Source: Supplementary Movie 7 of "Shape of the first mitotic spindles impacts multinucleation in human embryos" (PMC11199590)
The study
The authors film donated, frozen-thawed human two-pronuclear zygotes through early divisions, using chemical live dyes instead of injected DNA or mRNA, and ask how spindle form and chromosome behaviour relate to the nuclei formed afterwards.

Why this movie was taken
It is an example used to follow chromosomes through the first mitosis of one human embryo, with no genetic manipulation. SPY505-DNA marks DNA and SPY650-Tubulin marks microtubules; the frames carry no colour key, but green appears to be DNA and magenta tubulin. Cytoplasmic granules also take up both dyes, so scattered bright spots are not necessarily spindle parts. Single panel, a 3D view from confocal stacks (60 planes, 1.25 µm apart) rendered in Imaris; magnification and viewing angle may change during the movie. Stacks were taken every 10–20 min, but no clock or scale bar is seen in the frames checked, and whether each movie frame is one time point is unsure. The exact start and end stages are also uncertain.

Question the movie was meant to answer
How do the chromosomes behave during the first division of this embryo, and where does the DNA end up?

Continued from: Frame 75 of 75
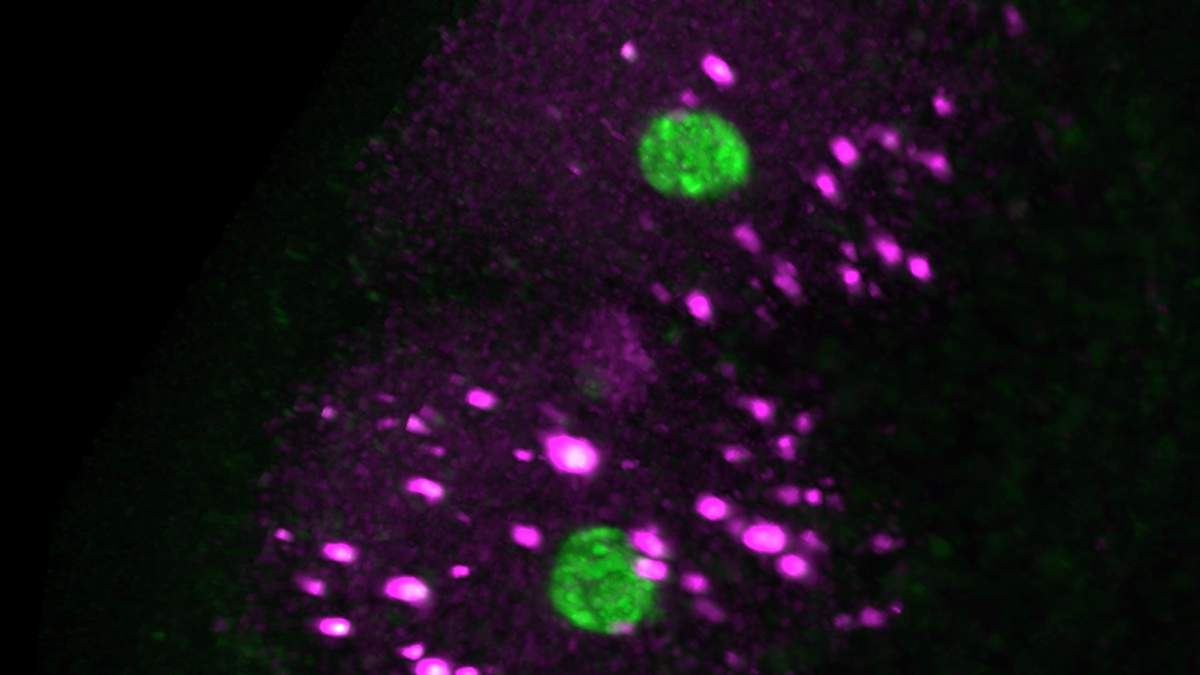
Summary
One bipolar spindle must capture the chromosomes of both parental genomes, align them and pull sister chromatids to opposite poles. A midzone then helps separate them, and two nuclei form. At frames 1–11 the zygote was in prometaphase: two chromosome masses flanked a small spindle, and a cluster, a smaller clump and two tiny bodies lay apart. The cluster was captured by frame 12 and a single band spanned the spindle from 15. The view enlarges to nearly twice its starting scale by frame 57; allowing for that, the plate thinned by about a quarter by frame 40 while the spindle lengthened only about a tenth. Metaphase persisted to about frame 53 with moving arms. The plate tightened at 54–56, and sisters had clearly separated by 57. A small chromatin body lagged from frame 61. The sets became rounded nuclei by frame 71, with an apparent furrow, and enlarged through 75. No clock is shown, but the frames group into about 24 stacks. If these are consecutive, the band took about 12 intervals to split (frames 15–57; 120–240 minutes) and the last eight (55–75) span 80–160 minutes. Published medians, about 135 minutes from pronuclear breakdown to anaphase and 45 from anaphase to furrowing [PMC9643329], fit the shorter spacing better, but embryos vary.

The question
The movie answers this partly, but well for most of the DNA. Scattered chromosomes congress (frames 1–21), align (21–56), separate (by 57) and form one nucleus at each end of the dividing embryo (71–75). Segregation is imperfect: chromatin trails from one set at frame 57, and an isolated body stays in the midzone from 61. At 75 it is a faint, rounded body beside the midzone remnant, joining neither nucleus. A micronucleus is likely: other filmed human zygotes formed one around a lagging chromosome [PMC9643329]. A companion movie of a two-cell embryo from this study shows a small, round DNA body persisting beside one daughter's nucleus; it may be this embryo, but that is not stated. Here neither envelope nor inheritance is shown, and completed cytokinesis is not seen. The movie cannot show chromosome identity, ploidy, parental origin, or whether the laggard came from the early cluster.

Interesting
1. The early spindle lies along a seam between two chromosome masses, with a cluster outside (frames 1–11). The parental genomes might assemble separately before merging, as reported in bovine and mouse zygotes [PMC8563290], or this could be one ring seen side-on. A companion bipolar embryo starts with a similar seam, so the seam alone need not signal an error. I have low confidence in parental separation. Allele-specific or parental chromatin labelling with kinetochore staining would test it.

2. The nuclei separate more in telophase than in late anaphase: their spacing about triples from frame 66 to 75 while the midzone shrinks. A companion embryo with no visible laggard shows a similar late separation, so it is probably a normal part of this division. Movement past granules makes migration fairly certain; its cause is not. Astral microtubules and dynein might pull the nuclei. Faster 3D imaging with local microtubule disruption or dynein inhibition would test this.

3. The laggard first keeps pace with the nearer set at a constant gap (frames 61–66), then is left beside the apparent furrow and fades (68–75). Its polar attachment may have failed, or an acentric fragment may have ridden the midzone. Stranding is fairly certain, the mechanism is not. Centromere and lamin staining, plus longer filming, would distinguish these and show its fate.

